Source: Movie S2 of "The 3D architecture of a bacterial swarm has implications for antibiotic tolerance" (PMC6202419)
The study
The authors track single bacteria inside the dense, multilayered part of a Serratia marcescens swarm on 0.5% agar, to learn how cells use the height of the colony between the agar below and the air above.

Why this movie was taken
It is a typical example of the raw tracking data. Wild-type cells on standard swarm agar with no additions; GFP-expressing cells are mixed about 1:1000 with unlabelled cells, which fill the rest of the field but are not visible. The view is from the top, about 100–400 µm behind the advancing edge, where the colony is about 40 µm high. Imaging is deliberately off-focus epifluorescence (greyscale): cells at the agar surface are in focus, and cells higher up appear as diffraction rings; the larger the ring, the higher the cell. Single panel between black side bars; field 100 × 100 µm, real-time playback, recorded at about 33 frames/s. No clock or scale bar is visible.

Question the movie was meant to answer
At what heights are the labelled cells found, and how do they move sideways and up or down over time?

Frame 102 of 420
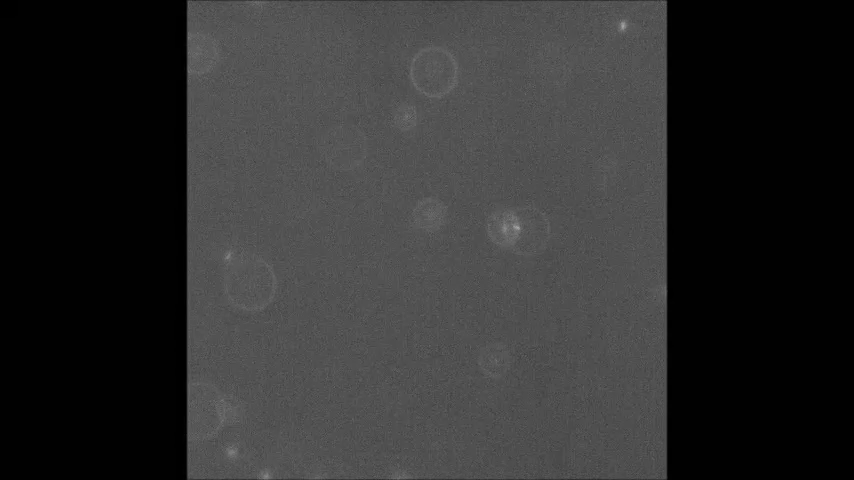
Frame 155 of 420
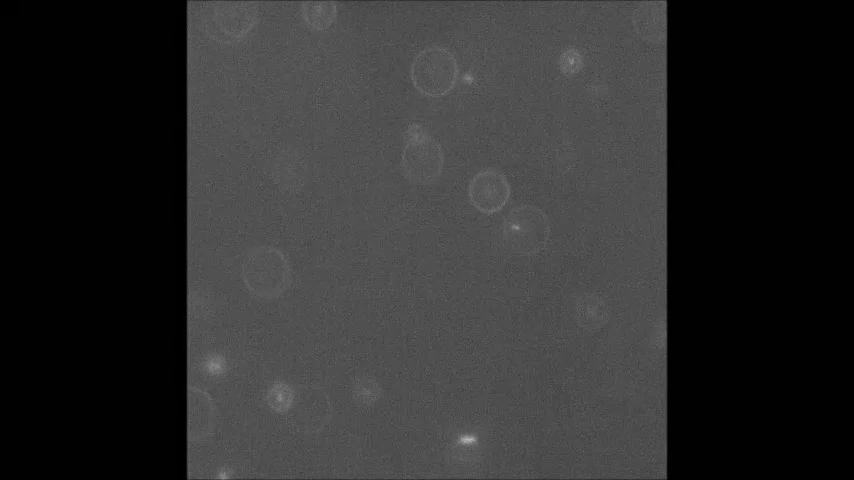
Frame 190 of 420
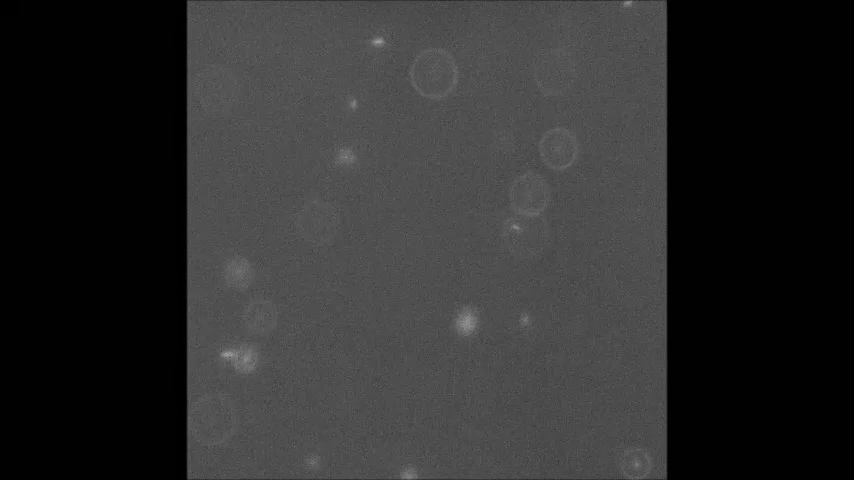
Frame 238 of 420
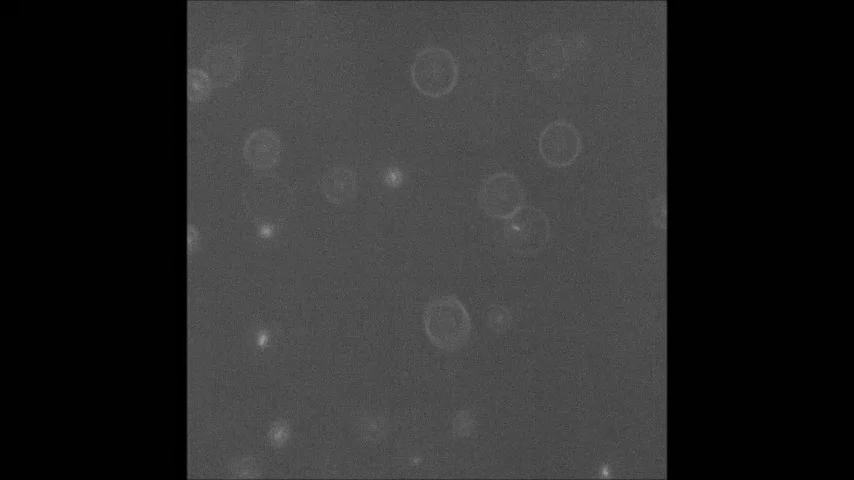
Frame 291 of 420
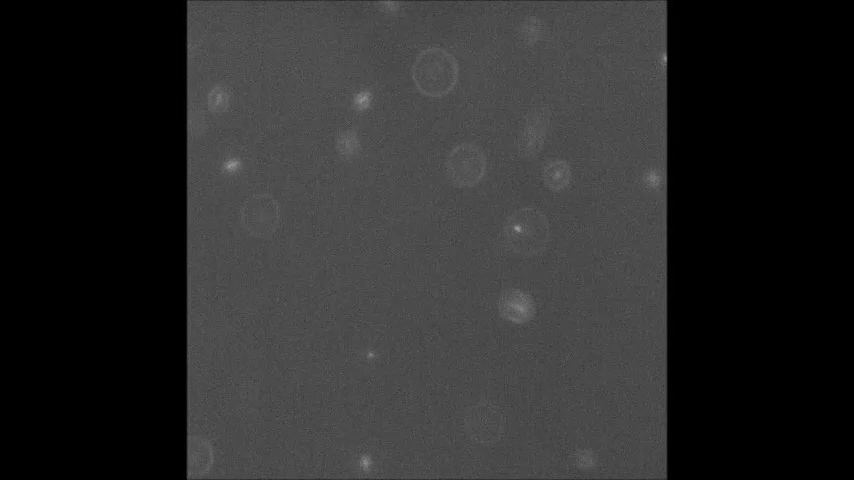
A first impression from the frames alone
Climbing cells stop in a slow upper zone, often slightly short of the motionless cell's level, which may leave a cell-poor gap below the air surface. Frames: separate climbers slow once their rings are broad and then hold a similar size. Many rings to the upper right stay slightly smaller than the motionless ring (for example frames 155, 216 and 252), and one cell stays high for about 5.7 s. Inference: if the motionless cell sits at the air surface, moving cells may be stopped below it by something other than the wall. A secreted surfactant layer, low crowding or poor propulsion near the surface are candidates. Established: Serratia swarmers secrete surfactants. Against it: some rings elsewhere are as wide as the motionless one or slightly wider, so the gap is not shown across the whole field.

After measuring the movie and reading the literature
Swarm cells slow down near the colony top
In one movie of a thick bacterial swarm, most cells tracked in the upper part slow down as they climb and some pause before leaving, which the source paper already reports; their apparent stop just below a motionless cell holds on only one side of the field and is probably a tilt.

This movie cannot test the proposed cause: it has no surfactant-free control and no marker of the air surface. What it can show is how cells move when high.

They do slow down. In 16 of 18 high tracks the cell is slower in the upper half of its own height range, and the relation holds between tracks after correcting for tilt (rho -0.68, p=0.002). Two tracks go the other way. Stopping is less general: 8 of 18 pause for about half a second or more, and 6 of those are then seen to leave, faster and lower. The long-held cell stays high for 5.7 s but wanders in height and twice speeds up. Against a simple picture, the very smallest rings were not faster in the pooled frames.

The cue that climbers stop slightly short of the motionless cell is regional. All five upper-right tracks are below it, yet 8 of 18 tracks spend over a tenth of their time above it, and the six that clearly exceed it are all on the left. Ring size falls steadily from left to right (rho -0.89), and agar-level spots look less sharp on the left, so a tilted focal plane or sloping surface is likely. This is inference. Against tilt alone, both motionless rings remain about 1 px of radius above the fitted plane, one to two standard deviations. The reference also drifts: both motionless rings shrink about 10%.

The motionless cell probably does not mark the air surface. Figure 1C looks, by eye, like this movie near frame 72 and labels that ring 35 µm in a roughly 40 µm colony. Absolute heights stay uncertain because the paper's scale bar and stated field size disagree.

The wider inference, a surfactant-dependent sparse layer under the air surface, is the source paper's own result. Wild-type occupancy collapses above level 11; the serrawettin mutant, glass-covered swarms and two species without surfactant have flat profiles, and added surfactin restores the drop. For slowing the support is thinner: speed is nearly flat under glass, but the mutant's speeds are stated and not plotted in the figures seen. The nearest other paper opened describes a fluid layer above B. subtilis swarms using nanorods.

Verdict: real slowing, already in print and partly explained there. The apparent gap below the motionless cell is most likely a lateral gradient and is not evidence for the layer. What remains is a caution about tilt and drift in ring-size heights.

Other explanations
1. Tilt of stage, focus or colony surface makes upper-right cells look lower. For: size vs x -0.89; sharp spots are less crisp at left (90th percentile 1.16 vs 1.55 and 1.45). Against: both motionless rings stay about 1 px above the fitted plane; only two fixed references; it does not explain slowing, which persists after correction. 75% for the 'short of' cue.
2. Low crowding or poor propulsion near the top without surfactant. For: also predicts slowing, and slowing alone is what this movie shows. Against: flat speed under glass (Fig 3D-E), though glass also changes the boundary and thins the layer. 25% as main cause of slowing.
3. Movers held about 1 µm below arrested cells. For: residual +0.03 and +0.05, 2 of 2 rings. Against: 1-2 SD, ten tracks, drifting reference, some tracks larger than the motionless ring. 15%.
4. Motionless rings are dirt or ghosts. Against: they shrink like defocused objects; the legend calls one an immobilised cell. 10% for at least one.
5. Fit bias: overlapping or faint rings alter size and centre, lowering apparent speed for steady broad rings. Against: the arrests are visible by eye. 10% as the main cause.

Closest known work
PMC6202419 (source, opened): same movie, same finding, same explanation, with mutant, add-back and glass tests; nothing biological is left as new. PMC6881698 (opened, passages): Bacillus subtilis; gold nanorods travel in fluid about 2 µm above swarming cells; same idea of cell-free upper fluid, but a monolayer edge and tracers rather than cells. PMC4613199 (opened, passages): bead flow on B. subtilis swarm surfaces; cites a stationary E. coli swarm surface and superdiffusive particles on Serratia and B. subtilis; no cell heights. PMC4598630 (not opened; search excerpt only): Lévy walks within swarms. Left over: a measurement caution about tilt and drift in this movie.

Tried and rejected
First detector favoured solid blobs and stopped at frame 366; replaced by one penalising ring interior and exterior, which recovers both motionless rings. The ring beside the anchored spot was first misfitted at 18.5 px and agreed with the other once the spot was masked. 'All climbers stop' was rejected: 8 of 18 pause. Absolute heights rejected: Fig 1C's bar implies a field of about 186 µm, the supplement says 100 µm, and the motionless ring comes out at about 28-31 µm, 33-36 µm or off-scale; Movie S6 rings of 34 px exceed what the Fig 1C anchor allows for 40 µm. Occupancy by height was not estimated because faint broad rings are missed. Fig 1C was matched to frame 72 by eye, not by registration.

